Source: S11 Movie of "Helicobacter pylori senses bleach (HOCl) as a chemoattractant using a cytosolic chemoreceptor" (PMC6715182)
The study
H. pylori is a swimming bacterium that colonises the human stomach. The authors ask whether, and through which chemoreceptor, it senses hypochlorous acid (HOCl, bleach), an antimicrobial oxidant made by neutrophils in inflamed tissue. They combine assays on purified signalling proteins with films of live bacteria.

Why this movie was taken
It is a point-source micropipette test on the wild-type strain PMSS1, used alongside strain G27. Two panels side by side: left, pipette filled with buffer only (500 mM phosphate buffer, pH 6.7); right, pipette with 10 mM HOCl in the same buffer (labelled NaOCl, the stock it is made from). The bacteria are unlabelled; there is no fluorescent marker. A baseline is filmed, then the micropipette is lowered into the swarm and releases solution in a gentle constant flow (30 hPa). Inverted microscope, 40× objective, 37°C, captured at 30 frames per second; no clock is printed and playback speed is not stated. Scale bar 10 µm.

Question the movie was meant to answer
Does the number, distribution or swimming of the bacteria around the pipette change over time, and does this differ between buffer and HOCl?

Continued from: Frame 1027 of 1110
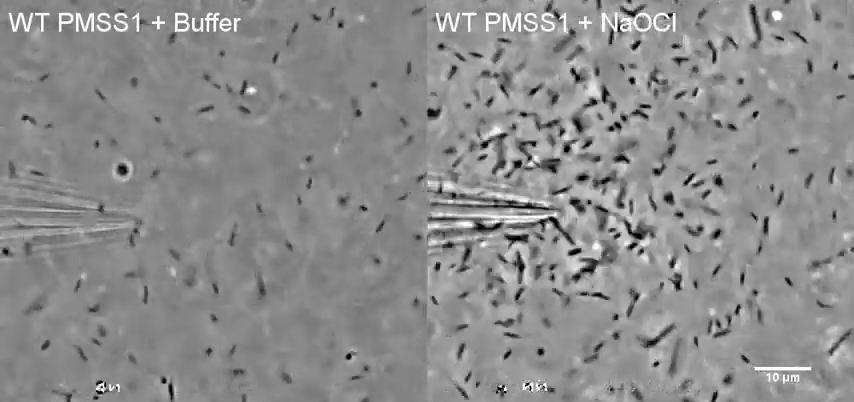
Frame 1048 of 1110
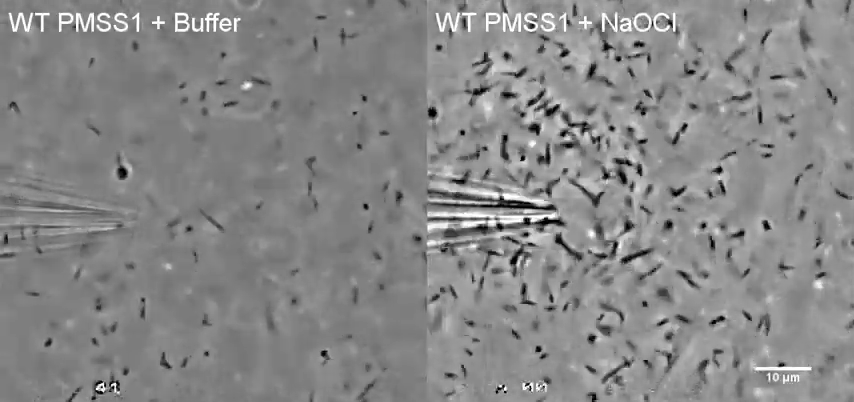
The bacteria still hold their swarm around the HOCl source, but the patch right at the opening empties again. Rods that crowded it at frame 1027 thin from about 1034. By 1048 some 6–7 µm ahead of the tip is nearly bare, although a few rods sit in it at 1045. Last time I took its refilling as evidence against late repulsion. The same patch keeps reopening, though, so brief avoidance of the strongest dose or local outflow stays possible alongside chance, and sparse buffer cells cannot serve as a control for it.

Below the tip, a long rod glides about 5 µm outward along its axis between 1037 and 1048, roughly 12 µm/s if movie and camera frames match. In buffer, what is probably one long rod swims a similar distance toward its tip in about seven frames. Single approaches thus happen without oxidant, and the HOCl effect lies in how many cells remain nearby. The number of sharp cells in either field is unchanged over this interval, so the gap at the opening is local rather than the start of dispersal.

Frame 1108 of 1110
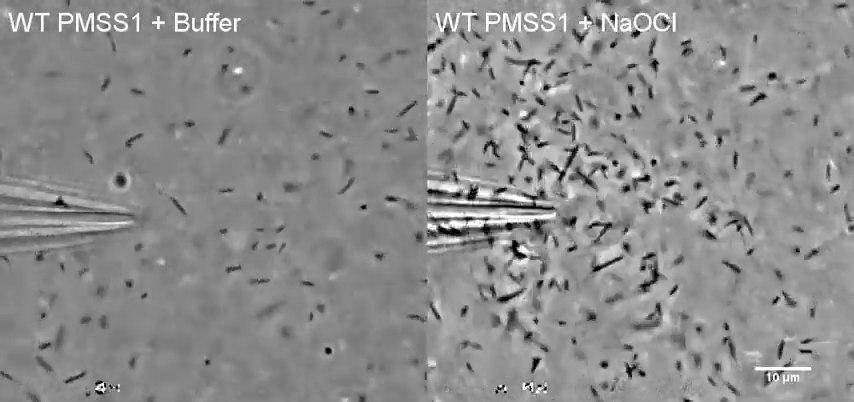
The bacteria end the film still swimming and still gathered around the HOCl source, so attraction lasted as long as it was tested. The clearest single-cell evidence is the long rod I last saw leaving: it continues outward to roughly 21 µm from the opening by about frame 1067, then backs along its axis at about 11 µm/s to about 12 µm by 1108. A reversal while heading down-gradient is what renewed CheY-P signalling should produce, though one spontaneous reversal would look the same.

The patch at the opening again alternates, bare at 1078, and over roughly the last 80 frames its innermost 6 µm is on average emptier than before while the zone 6–12 µm out stays as full. Brief avoidance of the strongest dose, outflow or chance could each do this. Yet a long rod touches the upper lip at 1098 and has moved about 5 µm off by 1108, so even a cell reaching the source can swim on.

Buffer-panel rods still pass without gathering, although slightly more are sharp as that pipette comes into focus. The contrast fits HOCl chemoattraction; identifying the receptor needs mutants, and longer-term damage remains untested.

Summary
*Helicobacter pylori* swims with polar flagella. From other work, chemoreceptors control CheA and CheY-P, which set how often a swimmer reverses; an attractant makes reversals rarer [PMC7834020]. At baseline (frames 1–148), both populations were dispersed and swam in mixed directions, with trackable rods near 18 µm/s. The pipettes appeared by frame 151, across a cut of unknown length, and no redistribution was clear through about frame 202. Image contrast stepped up at 201 (HOCl) and changed at 211 (buffer); the changes in sharp-cell number at those moments are display effects. Rods then gathered around the HOCl source from about frame 249, were crowded by 273–296, and formed a cloud about 20 µm wide on its outward side by 343. The remnant of an erased seconds counter changes every 30 frames, so the film runs in real time: gathering began about 3 s after the cut, and the film lasts 37 s.

The cloud persisted to 1108, with a fluctuating edge and a repeatedly emptying patch at the opening. Its rods rearranged about as fast as at baseline while compact bodies drifted little, so active swimming, rather than inflow or mass paralysis, best explains it. Cells probably suppress reversals up-gradient and restore them when leaving. Buffer-panel rods kept swimming, and sometimes reversed, without gathering.

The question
Yes: number and distribution change over time, and they differ between buffer and HOCl. Sharp cells within 20 µm ahead of the HOCl tip rise from about 12 (frames 201–209) to 23 (299–343) and 32–34 at the end, and the whole HOCl field roughly doubles; near the buffer tip they stay at about 6–10. Swimming continues in both; crowding prevents a fair comparison of speed or reversal rate.

The movie answers clearly for redistribution, but only partly for mechanism. It shows one field per condition, in a thin focal plane with changing contrast and a cut. In the study's own film of a *cheA* mutant at an HOCl source no cloud forms, which supports chemotaxis over simple trapping. This film alone cannot identify the receptor or show whether cells sense HOCl itself or a product of its reactions.

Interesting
1. Rods kept swimming within micrometres of a 10 mM HOCl source. Dilution, or consumption by the crowd, could keep the dose tolerable. I am confident that many stay motile, but not why; background subtraction could hide a few fixed cells. Map HOCl with a suitable probe at different cell densities, and assay speed and viability afterwards.

2. The patch ahead of the opening repeatedly emptied and refilled (for example thin at 982, filled by 997, nearly bare at 1048). Over frames 625–1108 its average occupancy was close to that of the surrounding cloud, but in about the last 80 frames it was nearly halved. This could be brief avoidance of the strongest dose, local outflow, or chance. Confidence in avoidance is low. Vary HOCl and flow, map flow with beads, and compare chemotaxis mutants in replicates.

3. Recruitment reached beyond the dense cloud: sharp cells more than 30 µm ahead of the HOCl tip also rose, from about 32 to nearly 60, rather than being depleted to feed it. The attractive gradient may extend past the field, or cells may be rising into the focal plane. Confidence that numbers rose is high, in the cause moderate. Film a wider field at several depths and compare it with the calculated HOCl gradient.

